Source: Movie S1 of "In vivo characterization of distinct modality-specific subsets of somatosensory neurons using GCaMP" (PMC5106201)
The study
The authors use genetically encoded calcium indicators (GCaMP3 or GCaMP6s) to record the activity of mouse dorsal root ganglion (DRG) sensory neurons, in culture and in live anaesthetised animals given mechanical, cold or heat stimuli.

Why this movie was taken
It is part of the in vitro tests of indicator sensitivity. DRG neurons from mice expressing GCaMP6s (Advillin-Cre x floxed-STOP-GCaMP6s) were dissociated and kept in culture for 15 to 40 hours. One neuron was held at -60 mV by perforated patch clamp and given single depolarizing pulses (2 ms, -60 to +50 mV). The paper does not say which cell in the view was stimulated, or when each pulse came. Single greyscale panel: GCaMP6s fluorescence, brighter when calcium rises. Inverted microscope, 40x oil objective. 169 frames; the legend gives 10 frames per second, though the methods give 0.1 to 1 Hz for in vitro imaging. Playback is accelerated. No clock or scale bar in the frames.

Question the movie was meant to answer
Does GCaMP6s fluorescence in a cultured DRG neuron change with single brief depolarizing pulses, and if so, in which cell and with what time course?

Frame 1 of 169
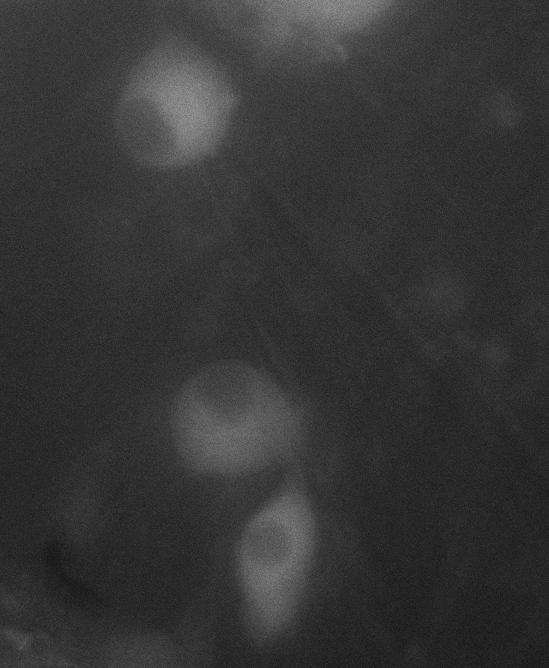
These dissociated DRG sensory neurons are at or near rest, with GCaMP6s giving a steady-looking dim glow in their cell bodies, though one frame cannot prove that calcium is at baseline. Three somata lie in focus: a rounded neuron near a large, out-of-focus cell, a second round neuron, and a spindle-shaped one close beside it. Each has fluorescent cytoplasm around a darker rounded area, most likely the nucleus, from which GCaMP is largely excluded. Advillin-Cre switches the indicator on in sensory neurons, so brightness differences between cells may reflect expression, thickness or focus as much as calcium.

In DRG neurons generally, resting calcium is kept near 100 nM by pumps and exchangers. Depolarization opens voltage-gated calcium channels, calcium enters across the plasma membrane, and release from the endoplasmic reticulum can add to it. Calcium-bound calmodulin in GCaMP6s then changes the indicator's shape and brightens it; slow unbinding makes the signal outlast the electrical event. A 2 ms step from -60 to +50 mV admits calcium mainly as the membrane repolarizes, when the channels are still open and the driving force returns. The test is whether so brief an entry visibly brightens one clamped neuron while its neighbours stay unchanged.

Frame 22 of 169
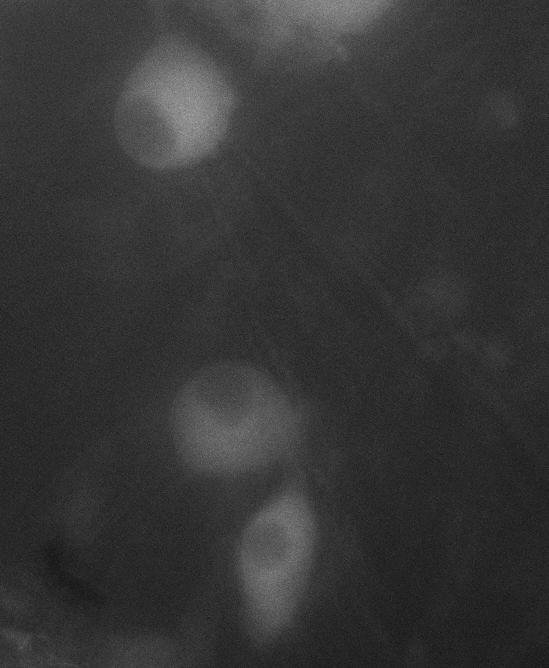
The neuron near the large, out-of-focus cell has just begun a calcium transient. After about twenty quiet frames, its GCaMP6s signal starts to lift at frame 21 and by frame 22 stands roughly 12% above baseline, once the local background is subtracted. The second round neuron, its spindle-shaped neighbour and the blurred large cell stay level, so a lamp change or a focus shift of the whole field does not explain it. A thin process leaving this soma's upper pole brightens with it, which suggests that calcium is entering soma and neurite together.

Before this, all the neurons were apparently near rest, with no spontaneous transients and leak probably balanced by extrusion and store uptake. A step of this speed, confined to one cell, is what a brief opening of voltage-gated calcium channels should give, so this is now the likely clamped neuron, although neither the pipette nor the pulse is visible. The nuclear region brightens in the same frames as the cytoplasm; with widefield light this may be cytoplasm above and below the nucleus as much as calcium inside it.

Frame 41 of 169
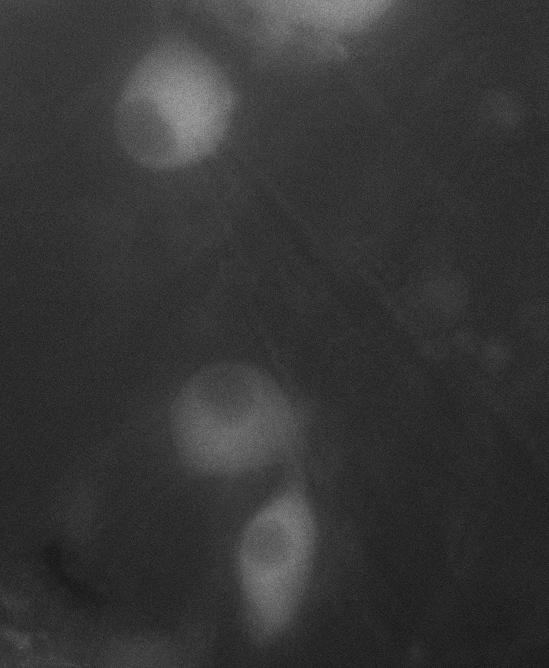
The neuron beside the large, out-of-focus cell completes its calcium transient and starts to clear it. Its GCaMP6s signal peaks at frame 25, nearly 20% above baseline after background subtraction, then falls until about half of the rise is left by frame 40. The second round neuron, the spindle-shaped one and the large cell do not follow this rise or decay. Entry therefore takes about four frames and removal tens of frames, as expected if pumps and stores clear calcium slowly and GCaMP6s releases it slowly. The process at the soma's upper pole fades sooner, probably because a thin neurite has more membrane for its volume.

Frame 41 is different: all the neurons brighten in the same frame, by about 6% in the spindle-shaped cell, 4% in the first neuron and the large cell, and 2% in the second round neuron. The cell-free background does not brighten, and nucleus and cytoplasm of the spindle-shaped neuron jump together. One voltage-clamped cell should not drive the others like this, so a shared change in the indicator itself, such as recovery during a brief pause in excitation, is a better guess than a second evoked entry.

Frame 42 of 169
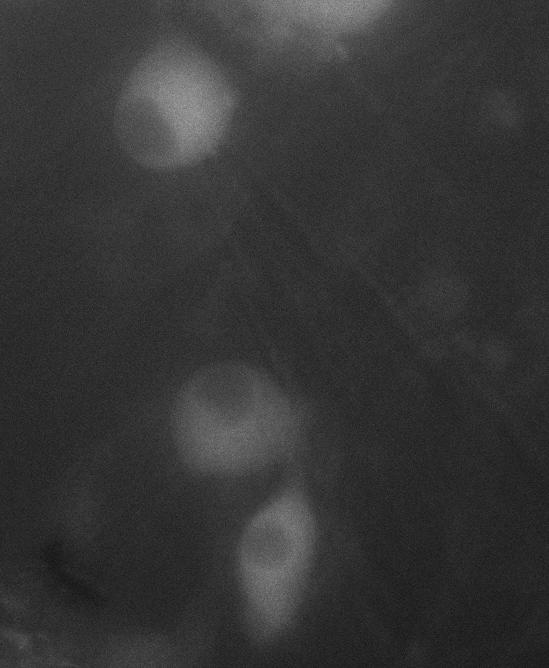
All the neurons are losing the shared brightening of frame 41. In one frame the GCaMP6s signal drops by about 3% in the neuron beside the large, out-of-focus cell and in the spindle-shaped neuron, by a little under 2% in the large cell and by under 1% in the second round neuron. So fast a fall is unlike the first neuron's transient, which took tens of frames to fade. It therefore looks less like calcium being pumped out than like a change in the indicator common to all the cells, perhaps light-driven dimming after a short pause in excitation; related calcium indicators do photoinactivate reversibly (PMC10523504).

Underneath this, the first neuron is still above the level it held before its own transient, so it is probably still clearing that calcium load. The other cells are near their earlier levels or approaching them. This step adds no new evoked entry and does not change the view that the first neuron is the likely clamped cell.

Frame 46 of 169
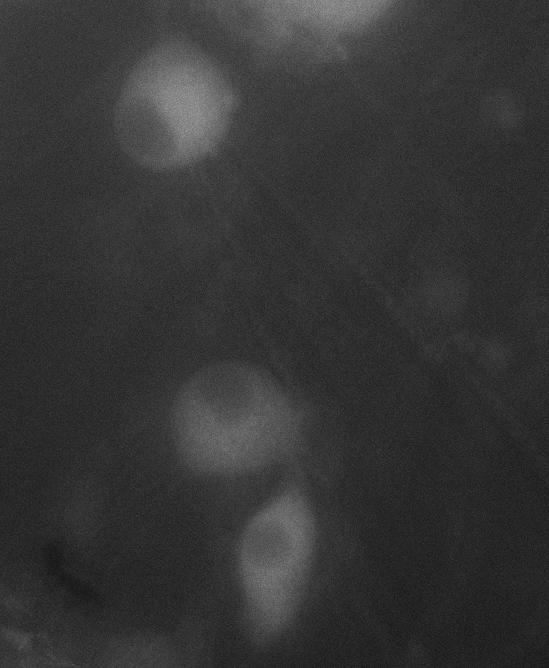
The neuron beside the large, out-of-focus cell is still clearing the calcium it took up about twenty-five frames earlier. Its GCaMP6s signal falls steadily over these four frame steps, by about 4% of its background-subtracted level, but remains above the level from which the transient began. The last of the frame 41 brightening accounts for part of this fall. The spindle-shaped neuron and the second round neuron return to within about 1% of their level before frame 41 and then stay flat, so the shared brightening has nearly gone.

The contrast between the cells is informative: a fading tail remains only in the cell that had the transient, which fits extrusion, store uptake and slow release of calcium by GCaMP6s. No new entry begins here, and the first neuron remains the likely clamped cell.

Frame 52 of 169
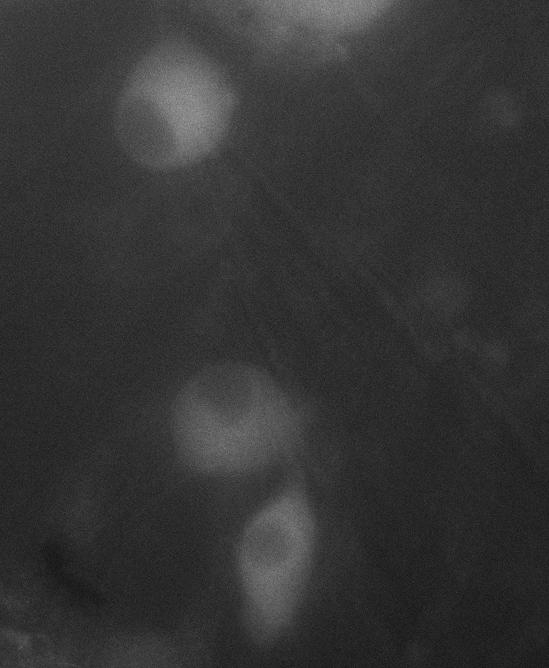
The neuron beside the large, out-of-focus cell continues to return toward resting calcium. Its GCaMP6s signal drops only slightly further over these six frame steps and is now a few per cent above the level it held just before its transient near frame 21. The slowing fall is what clearance should look like as the calcium load, and so the work left for pumps and stores, becomes small. The second round neuron, the spindle-shaped one and the blurred large cell stay within about 1% and show no transient.

Most of the recovery has therefore taken about thirty frames. At 10 frames per second that is about 3 s, close to what GCaMP6s shows in other sensory neurons, where an average decay constant of 2.6 s was measured in ganglia ex vivo (PMC6709205). At 1 Hz or slower the decay would be unusually long, so the faster frame rate fits the cell better. No new pulse response appears in this interval.

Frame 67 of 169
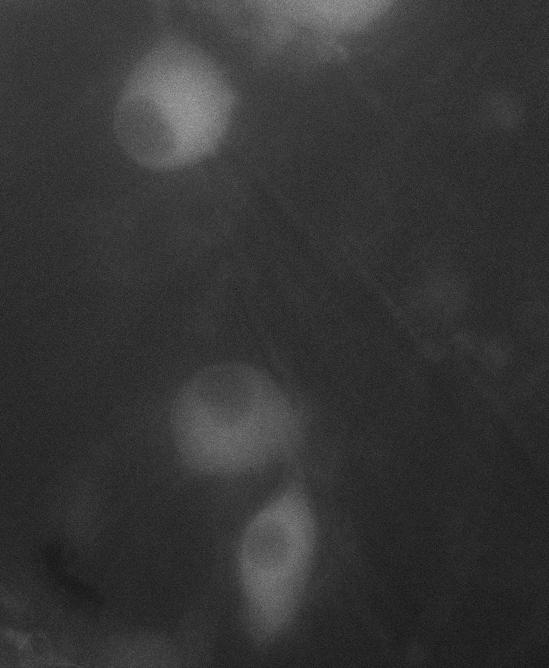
The neuron beside the large, out-of-focus cell fires up a second calcium transient at the end of this interval. Its GCaMP6s signal is close to its earlier resting level through frame 66, then jumps by about 11% of its background-subtracted level in the single step to frame 67. The second round neuron, the spindle-shaped one and the large cell do not share the jump, while the process at the first soma's upper pole brightens with it. This is the same cell and the same abrupt, private onset as near frame 21, about 46 frames earlier, so the neuron is now a strong candidate for the clamped cell.

Earlier in the interval, at frame 58, the neurons brightened slightly together, by under 2%, and faded within a few frames. Because it was shared, this resembles the event at frame 41 and is probably not evoked calcium entry.

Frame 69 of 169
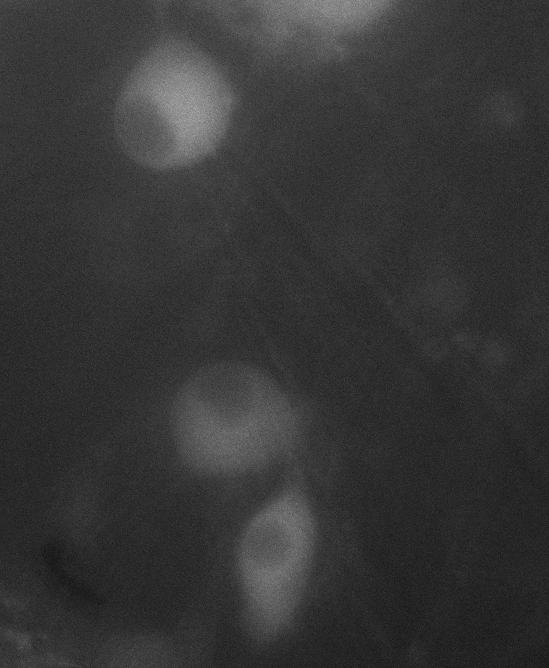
The neuron beside the large, out-of-focus cell carries its second calcium transient to its peak. Its GCaMP6s signal rises again in each of the two frame steps, reaching about 18% above the level of frame 66 after background subtraction. The soma's centre lags slightly behind its rim, which could reflect calcium spreading inward from the membrane, but blur makes this uncertain. The nuclear region brightens over the same frames, partly or wholly from cytoplasm above and below it. The second round neuron, the spindle-shaped one and the blurred large cell stay level.

The rise took about three frames. At 10 frames per second this is about 0.3 s, within the range of 0.2 to 0.5 s reported for GCaMP6s after single action potentials (PMC5898788, PMC6709205). The signal keeps climbing long after a 2 ms pulse would have ended because GCaMP6s binds calcium slowly. A second response of similar size in the same soma makes this very probably the clamped neuron.

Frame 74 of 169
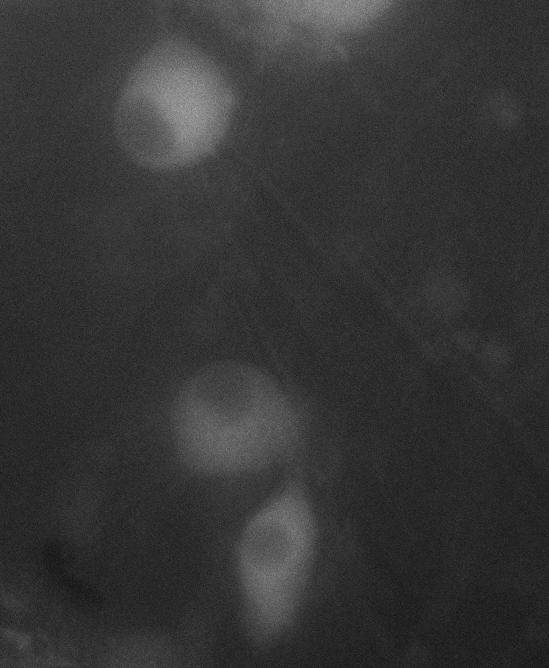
The neuron beside the large, out-of-focus cell has passed its second calcium peak and is beginning to clear the load. Its GCaMP6s signal falls a little in every frame step, keeping about three-quarters of its rise by frame 74. The second round neuron, the spindle-shaped one and the blurred large cell stay level, so this is recovery in one cell rather than bleaching or dimming across the field.

The slow shoulder after a fast rise is typical of a brief calcium entry read out by GCaMP6s: the channels have probably been shut since shortly after the peak or earlier, while pumps and stores lower calcium and the indicator lets go of it gradually. The process at the soma's upper pole has faded further than the soma, as at the first transient, which suggests that calcium clears faster in the thin neurite than in the rounded cell body.

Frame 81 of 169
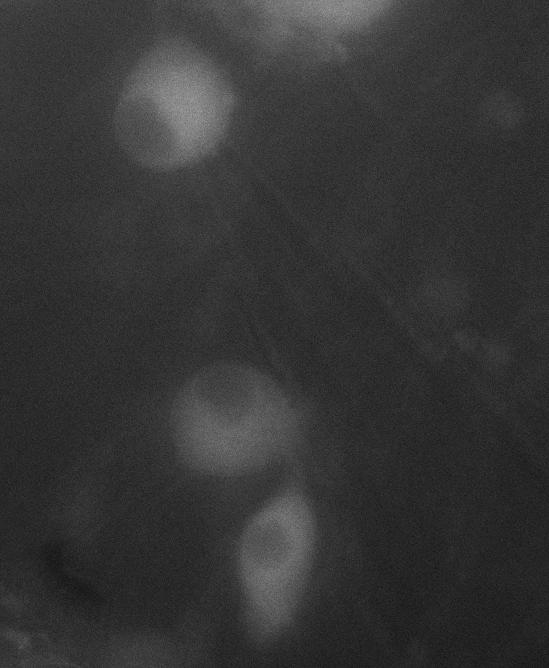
The neuron beside the large, out-of-focus cell is well into clearing its second calcium load. Its GCaMP6s signal falls steadily over these seven frame steps, so that about a third of the rise above the frame 66 level remains at frame 81. The nuclear region falls with the cytoplasm. The second round neuron, the spindle-shaped one and the blurred large cell show no matching fall, which places the recovery in this cell alone.

This repeats the course of the first transient, a rise over a few frames followed by a decline over tens of frames, so the cell probably handles each load in the same way, by extrusion, store uptake and slow release from GCaMP6s. No new entry starts here, and the other neurons give no sign of spontaneous activity.

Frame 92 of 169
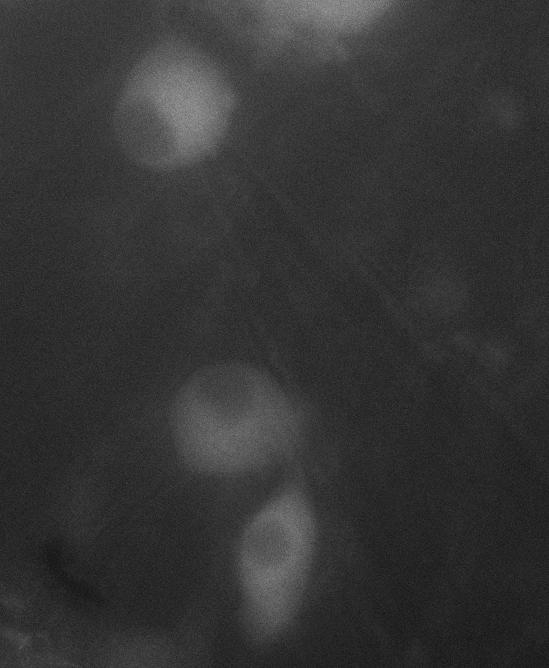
The neuron beside the large, out-of-focus cell has almost finished clearing its second calcium load. Its GCaMP6s signal falls smoothly over these eleven frame steps and by frame 92 is back at about the level it held just before the rise at frame 67. The slope is now shallow, as expected when little excess calcium is left for the pumps and stores. The second round neuron, the spindle-shaped one and the blurred large cell stay nearly level and show no transient.

The return has taken about 23 frames from the peak, or 2.3 s at 10 frames per second. That is similar to GCaMP6s in other sensory neurons, so the indicator and the cell's calcium clearance both look ordinary, and there is no lasting overload after the pulse. No further entry begins in this interval.

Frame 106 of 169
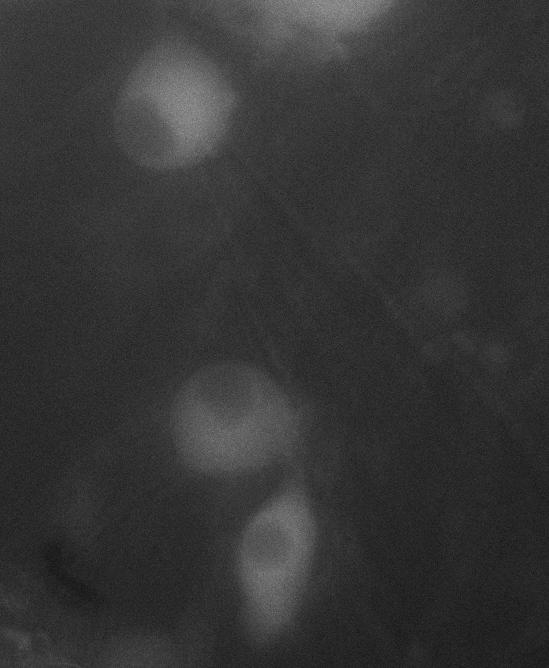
The neuron beside the large, out-of-focus cell keeps drifting down toward rest, with no new calcium entry over these fourteen frame steps. Its GCaMP6s signal falls slowly and smoothly and ends somewhat below the level from which the second transient began. That earlier level probably still included the tail of the first load, and slow bleaching may add to the decline. The second round neuron, the spindle-shaped one and the blurred large cell change by about 1% or less.

From peak to here, the decline follows one slow exponential with a time constant of about 20 frames, or 2 s at 10 frames per second. A single small load being removed by pumps and stores, with slow release from GCaMP6s, is enough to explain it; the frames do not separate the cell's clearance from the indicator's own kinetics. The neuron shows no spontaneous transient between the evoked-looking ones, as a cell held at -60 mV should not.

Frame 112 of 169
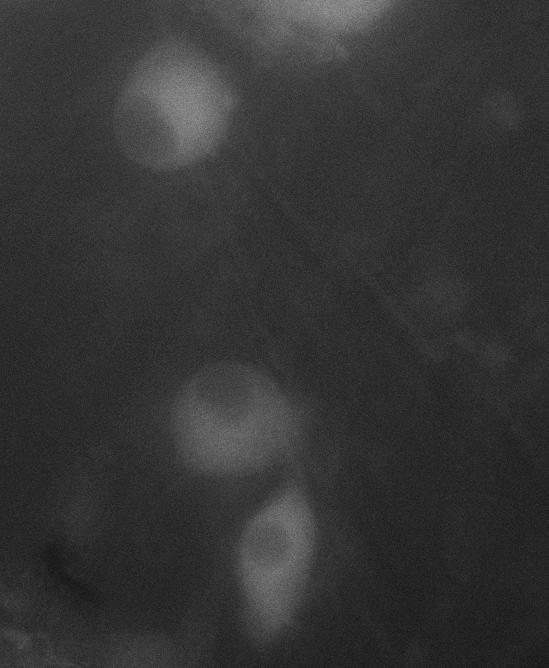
The neuron beside the large, out-of-focus cell is close to resting calcium again. Its GCaMP6s signal declines by only about 2% over these six frame steps, the last of the slow fall after its second transient, and no new entry begins. Its contrast between cytoplasm and nuclear region is back to that of the opening frames. The second round neuron and the spindle-shaped one also change little.

The large cell lies partly in view and is blurred, so a small rise in it would be harder to see, but it has given no transient at either of the times when the first neuron responded. The case for the first neuron as the clamped cell therefore rests on two large, private responses against none elsewhere. It now has a quiet baseline from which any further response should stand out.

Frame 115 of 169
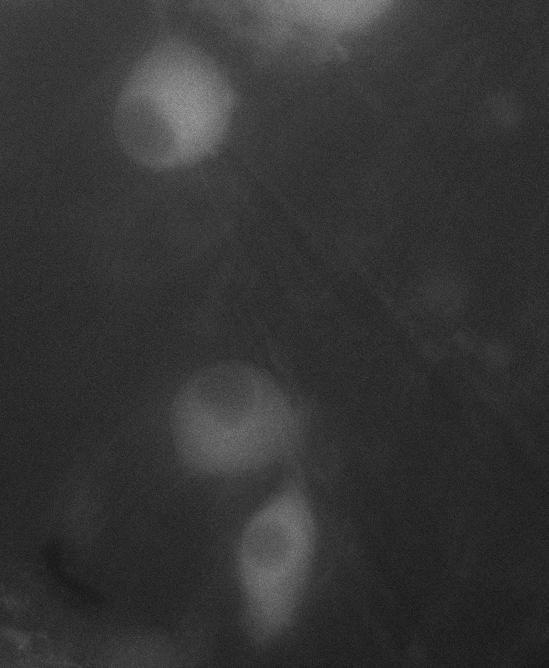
The neuron beside the large, out-of-focus cell starts a third calcium transient. Its GCaMP6s signal is at its lowest so far at frame 113, lifts slightly at frame 114 and by frame 115 stands about 13% above that level after background subtraction. The process at its upper pole brightens in the same frames, so the faint strand seen above the soma is most likely a neurite of this cell taking part in the response rather than a sign of a focus shift. The second round neuron, the spindle-shaped one and the blurred large cell stay level.

The onset comes about 47 frames after the second, which itself came about 46 after the first. So regular a spacing in one cell, with none in its neighbours, fits timed pulses from the patch clamp better than spontaneous activity. At 10 frames per second the interval is close to 5 s, though the frames do not show the pulse itself.

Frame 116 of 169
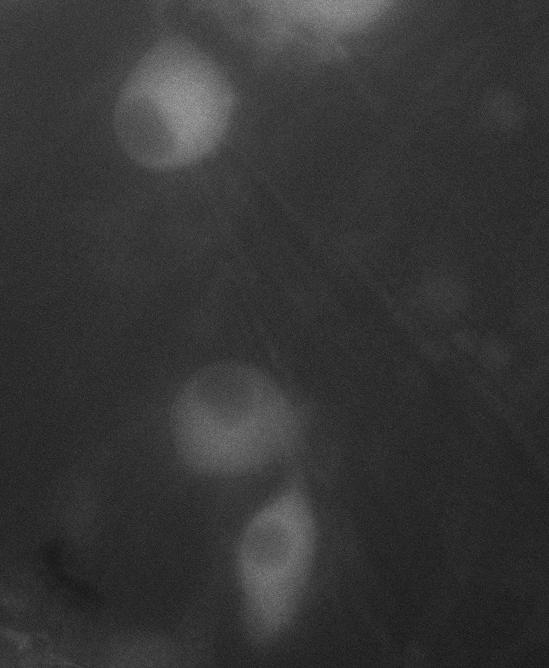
The neuron beside the large, out-of-focus cell is still filling with calcium signal. In this single step its GCaMP6s brightness rises by a further 4% or so of its background-subtracted level, reaching most of the height of its earlier transients. The nuclear region brightens with the cytoplasm, and the neurite at the upper pole is already at its own plateau, ahead of the soma. A thin process has little volume behind each patch of membrane, so calcium entering across it probably reaches a high level sooner.

The second round neuron, the spindle-shaped one and the blurred large cell do not brighten beyond the faint, field-wide flicker of this frame. The rise is therefore specific to this cell, and its slowing increments suggest that GCaMP6s is approaching its peak.

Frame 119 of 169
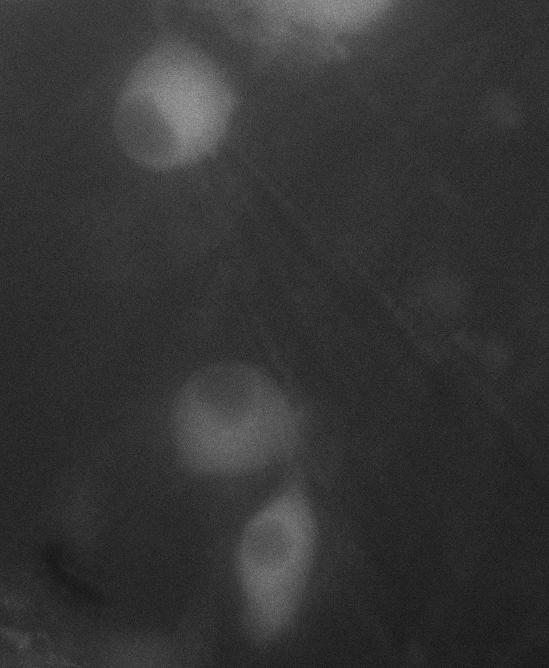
The neuron beside the large, out-of-focus cell reaches the peak of its third calcium transient and begins to come off it. Its GCaMP6s signal is highest at frame 117, a little over 18% above the pre-rise level after background subtraction, and is slightly lower at frame 119. The crisper border between cytoplasm and nuclear region is explained by the brighter cytoplasm; the borders of the neighbouring cells do not sharpen. The second round neuron, the spindle-shaped one and the blurred large cell stay level.

This is the same size and the same three-to-four-frame rise as in the first two responses, so the neuron probably admits a similar calcium load each time, with little sign of run-down of its calcium channels or of saturation of the indicator. This soma is very probably the clamped one.

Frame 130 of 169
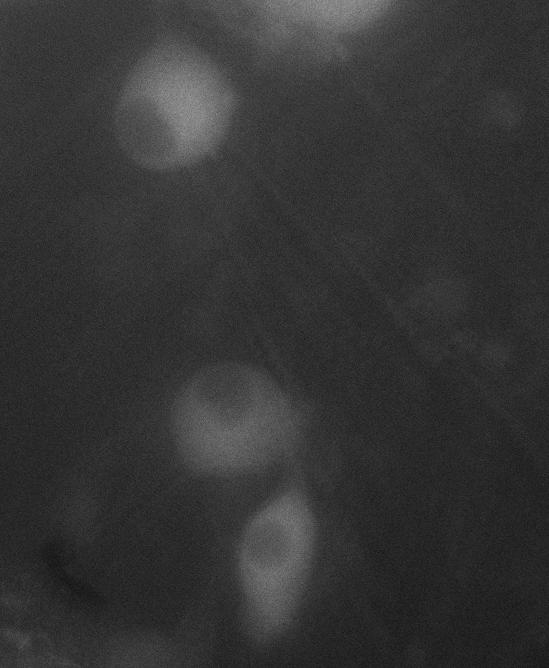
The neuron beside the large, out-of-focus cell is clearing its third calcium load. Its GCaMP6s signal falls steadily over these eleven frame steps, leaving about half of the rise by frame 130, and the nuclear region falls with it. The second round neuron, the spindle-shaped one and the blurred large cell show no matching decline, which argues against a lamp change or bleaching shared across the field.

Extrusion, store uptake and slow unbinding of calcium from GCaMP6s produce this pattern, and it repeats the decay after the earlier two transients. The neurite at the soma's upper pole is already near its resting brightness, so calcium again clears sooner in the thin process than in the cell body. Soma position does not shift noticeably, so a focus drift is not needed to explain the fading.

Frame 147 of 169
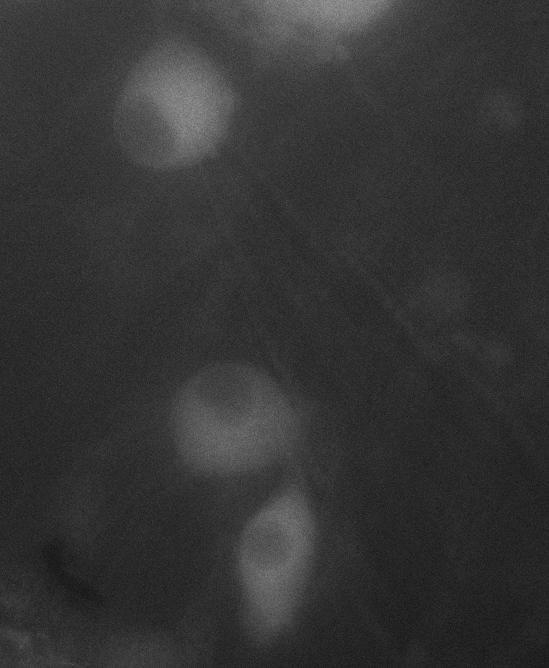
The neuron beside the large, out-of-focus cell returns to resting calcium after its third transient. Its GCaMP6s signal falls by about 7% of its background-subtracted level over these seventeen frame steps and flattens near the level it held before the rise. The softer nuclear border at the end follows from the dimmer cytoplasm. The time constant of the whole decay is again about 20 frames, 2 s at 10 frames per second, so pumps and stores deal with this load as they did with the last.

No other cell shows a transient. The spindle-shaped neuron dims slowly, by about 1%, with no preceding rise, so this is more likely slow bleaching or a slight drift than calcium clearance. The first neuron now has a third complete rise and fall, which neither of its in-focus neighbours has had.

